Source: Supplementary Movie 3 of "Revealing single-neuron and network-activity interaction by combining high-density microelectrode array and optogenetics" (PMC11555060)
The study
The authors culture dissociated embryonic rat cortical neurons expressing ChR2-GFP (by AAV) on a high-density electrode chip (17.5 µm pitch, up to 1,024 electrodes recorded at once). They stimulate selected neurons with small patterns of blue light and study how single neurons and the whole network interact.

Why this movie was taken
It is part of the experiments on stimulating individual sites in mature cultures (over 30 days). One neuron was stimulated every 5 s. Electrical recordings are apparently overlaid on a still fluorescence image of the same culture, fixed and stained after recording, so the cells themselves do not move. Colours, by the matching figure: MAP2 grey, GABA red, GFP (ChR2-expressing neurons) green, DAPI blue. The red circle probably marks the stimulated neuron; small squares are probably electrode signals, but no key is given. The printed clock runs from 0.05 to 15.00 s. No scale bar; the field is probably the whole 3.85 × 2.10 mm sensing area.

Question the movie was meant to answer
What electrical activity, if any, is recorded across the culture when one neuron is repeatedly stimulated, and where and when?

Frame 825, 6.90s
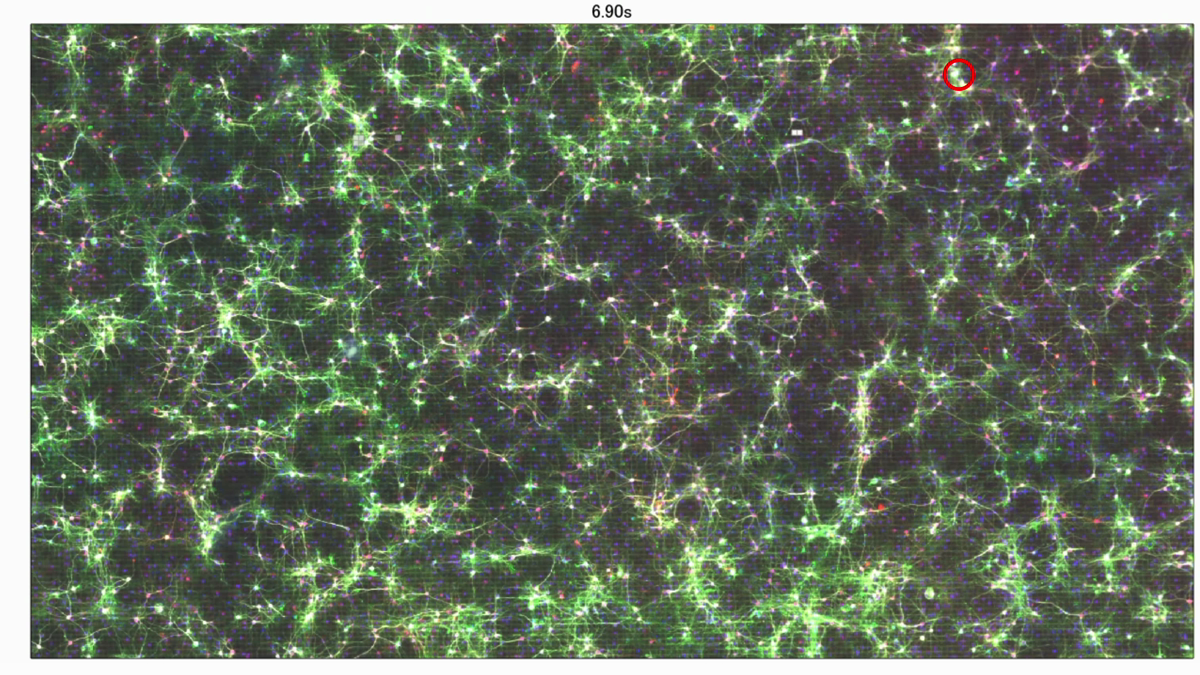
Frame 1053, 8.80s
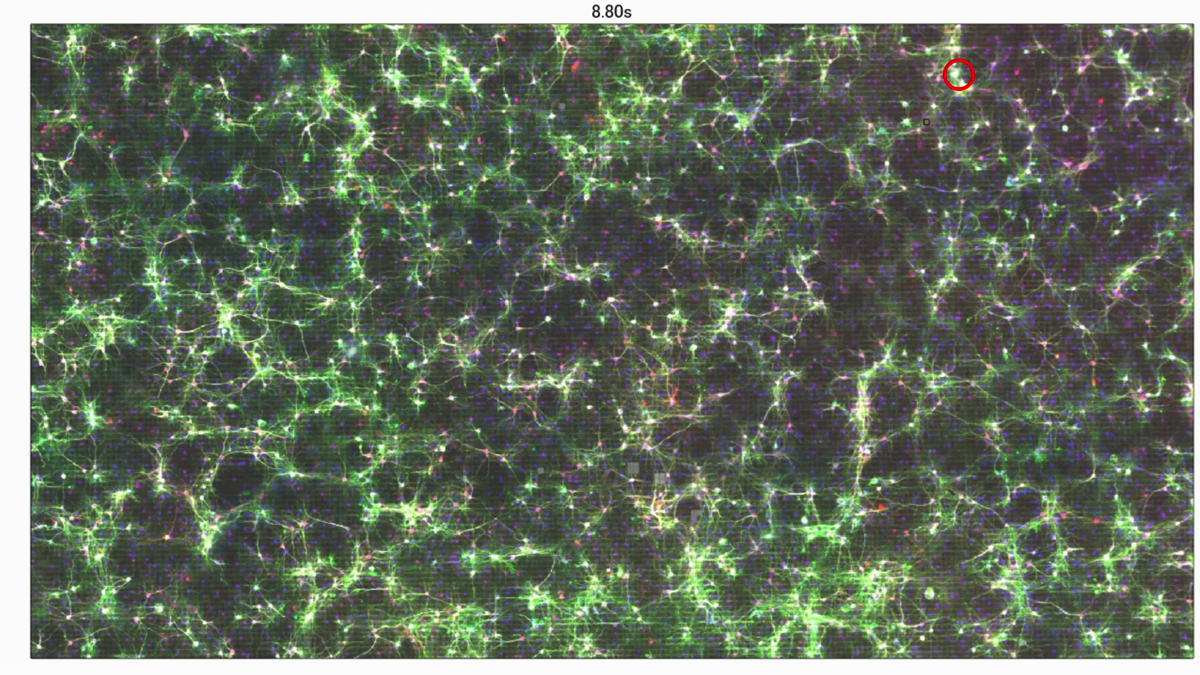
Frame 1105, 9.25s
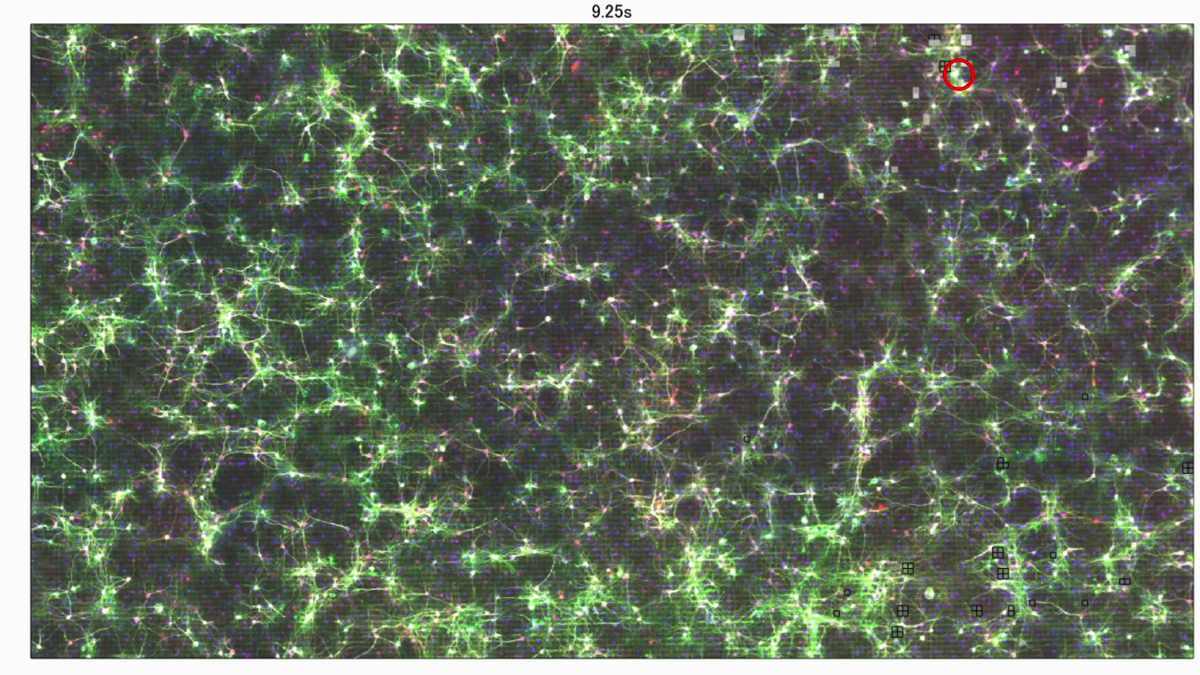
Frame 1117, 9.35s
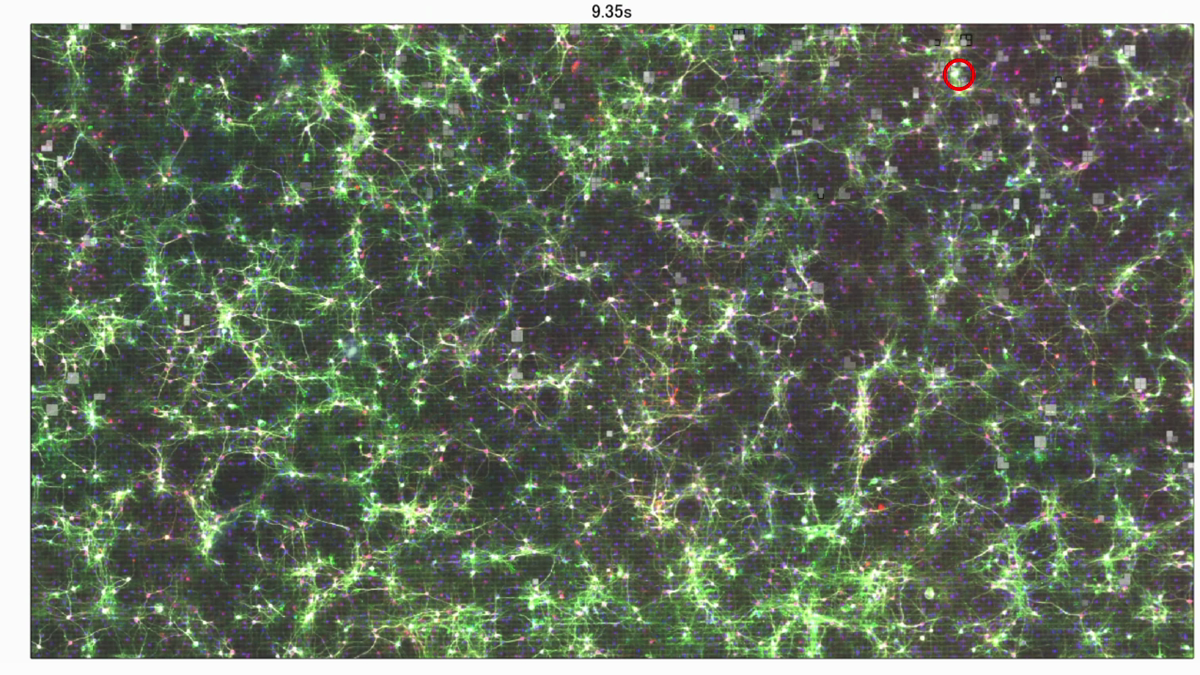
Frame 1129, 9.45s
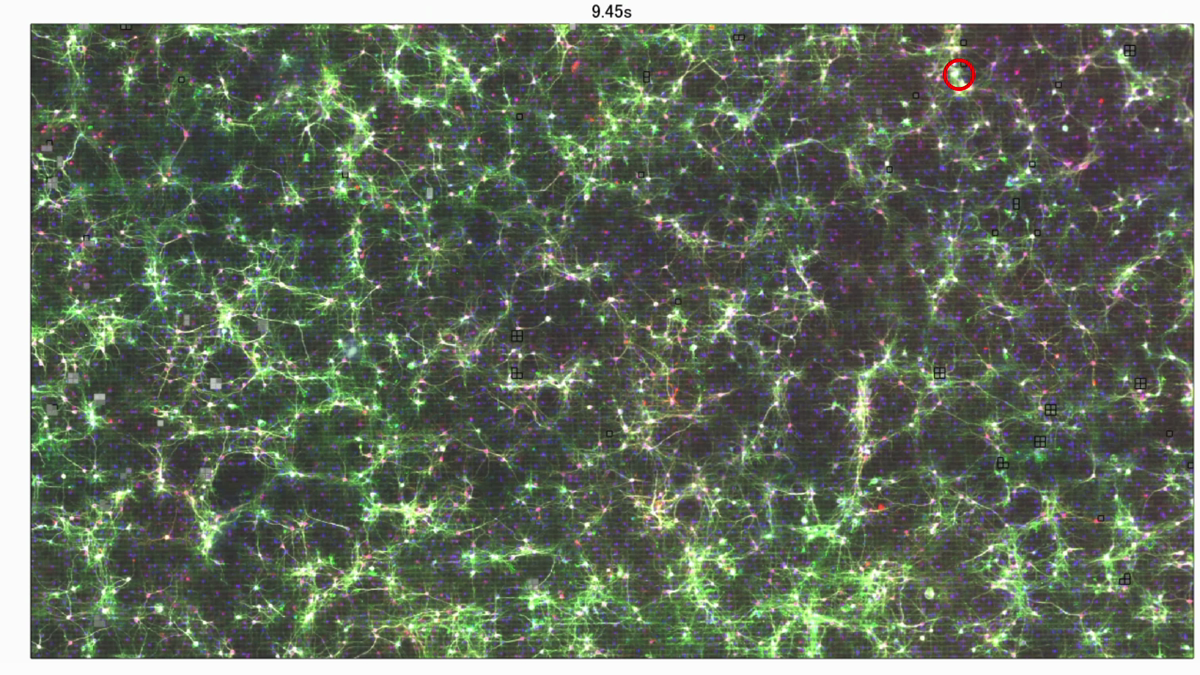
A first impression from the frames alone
A small assembly that fires just before a burst is skipped by that burst. Seen: about ten lower-edge sites fire at 9.10-9.15 s and are outlines at 9.25 s. When the wave crosses the culture at 9.35 s, most of these sites stay unmarked, although sites just above them fill. The same blocks are recruited at 4.30-4.35 and 14.35-14.40 s, when they had not just fired. Inference: brief prior firing makes a local group unavailable for at least about 200 ms, through synaptic depression, after-hyperpolarisation or local inhibition, and this reshapes a network-wide wave. It is an accidental within-culture comparison of one perturbed and two unperturbed bursts.

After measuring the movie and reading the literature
A patch that fired early sat out
In one of three light-triggered waves in a culture of rat neurons, a patch that had discharged about a fifth of a second earlier was left out, along with silent neighbours, but whether the early discharge caused this cannot be told from one event.

Whether prior firing caused the omission cannot be tested here: the movie holds one pre-fired burst and two without pre-firing, and the other two movies contain no bursts.

What is seen is solid. Three network bursts start near the stimulated leader neuron. I traced 242 electrode blocks. Fifteen in the lower right discharge together at 9.10-9.15 s, and only 2 of 15 join the wave that follows. All 15 joined the burst at about 4.3 s and 14 joined at about 14.35 s; none of the region's 28 blocks had fired in the half second before those. The counts hold across four thresholds, and outlined blocks can re-light, so the drawing does not create the gap.

Several measurements speak against the first reader's explanation. Neighbours that had stayed silent dropped out as well: of blocks that joined burst 3, burst 2 recruited 1 of 7 silent neighbours and 2 of 14 assembly blocks, against 98 of 117 elsewhere. Nine of 12 pre-fired blocks elsewhere joined. In burst 1, 13 of 14 assembly blocks refired 150-200 ms after firing, so there is no obligatory 200 ms silence. Most tellingly, the lower middle of the culture joined 44 of 49 in burst 1 but 2 and 6 of 49 in bursts 2 and 3, with few of its blocks firing beforehand. Regions of this culture can therefore drop out of a wave without having fired.

One measurement favours a local deficit. Comparing burst 2 with burst 3, the drop-out is confined to the lower right and five centres on its border; no other neighbourhood fails. The place also matches the start of the paper's second spontaneous burst class (Fig. 6d), so the discharge may have been a failed start from a competing zone. That is inference. I put a transient local loss of excitability at about 45% and ordinary variability in spread at about 40%. The mechanism is untested.

The paper describes induced bursts as following a fixed pattern and plots first-spike order; neither the text read, Figs 5 and 6, nor Supplementary Figs 6-8 report a local omission.

The principle is known. Burst-initiation zones become depressed and alternate (PMC6554329), and evoked responses shrink after recent activity (PMC3240185; PMC4505148). I did not find, in 8 searches, a sub-burst discharge cutting one zone out of another leader's wave, but one event cannot establish it. The authors' 200 stimulations could.

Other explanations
1. Ordinary variability in how far each wave spreads (about 40%). For: the lower middle joined 44/49, 2/49, 6/49 with only 5, 6 and 4 blocks firing beforehand, so regions drop out without prior firing; silent lower-right neighbours also fail. Against: between bursts 2 and 3 the change is confined to the lower right and its border.
2. Weaker drive or a lost relay into the region, including feed-forward inhibition set off by the early discharge (about 10%). For: neighbours fail too. Against: nothing here separates it from the others.
3. Display or spike-detection artefact (about 5%). For: no key, 50 ms steps, fading fill. Against: outlines re-light; counts do not depend on threshold.
4. Obligatory unavailability for 200 ms after firing (first reader's strong form): contradicted by 13/14 refirings at 150-200 ms in burst 1. A longer or drive-dependent deficit is not excluded.

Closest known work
Nearest: PMC6554329 (passages read): burst-initiation zones in cortical cultures alternate, local networks entering a depressed state by depletion of local resources. Same: local, activity-dependent unavailability. Differs: it concerns repeated burst initiation. Left as new, if causal: a sub-burst discharge excluding a zone from a wave begun elsewhere.
PMC3240185 (opened): evoked response length recovers exponentially with pre-stimulus inactivity; network-wide, after bursts.
PMC4505148 (passages read): double pulses in cortical cultures; excitability recovers gradually from about 10-100 ms with GABA-A transmission intact. Same time scale, controlled; no excluded region in what was read.
PMC4815764 (opening passages read): HD-MEA, state-dependent propagation among shared sub-populations; closest to rival 1.
PMC8490437 (passages read): sub-linear collision of two waves in mouse barrel cortex, 10 ms delay.
PMC3704672 (not opened; abstract opening): leader neurons and evoked patterns.

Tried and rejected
- Lock-out after an outline: rejected, outlines re-light.
- Threshold dependence: none from 0.04 to 0.15.
- Assembly as a reliable light response: rejected, near-target sites fire after all three stimuli, the assembly once; a one-off indirect response is not excluded.
- Burst 2 simply weak: not enough by itself, 109 against 117 blocks outside the lower right in bursts 2 and 3.
- General effect of recent firing on recruitment: not found. Outside the assembly, 200 ms window, pre-fired against not: burst 1 8/11 v 184/216; burst 2 10/17 v 100/210; burst 3 10/14 v 112/213. Many pre-fired sites are near the target, so this is a weak test.
- Prior firing as a necessary condition for a regional drop-out: rejected by the lower middle.
- Obligatory 200 ms refractoriness: rejected by burst 1.

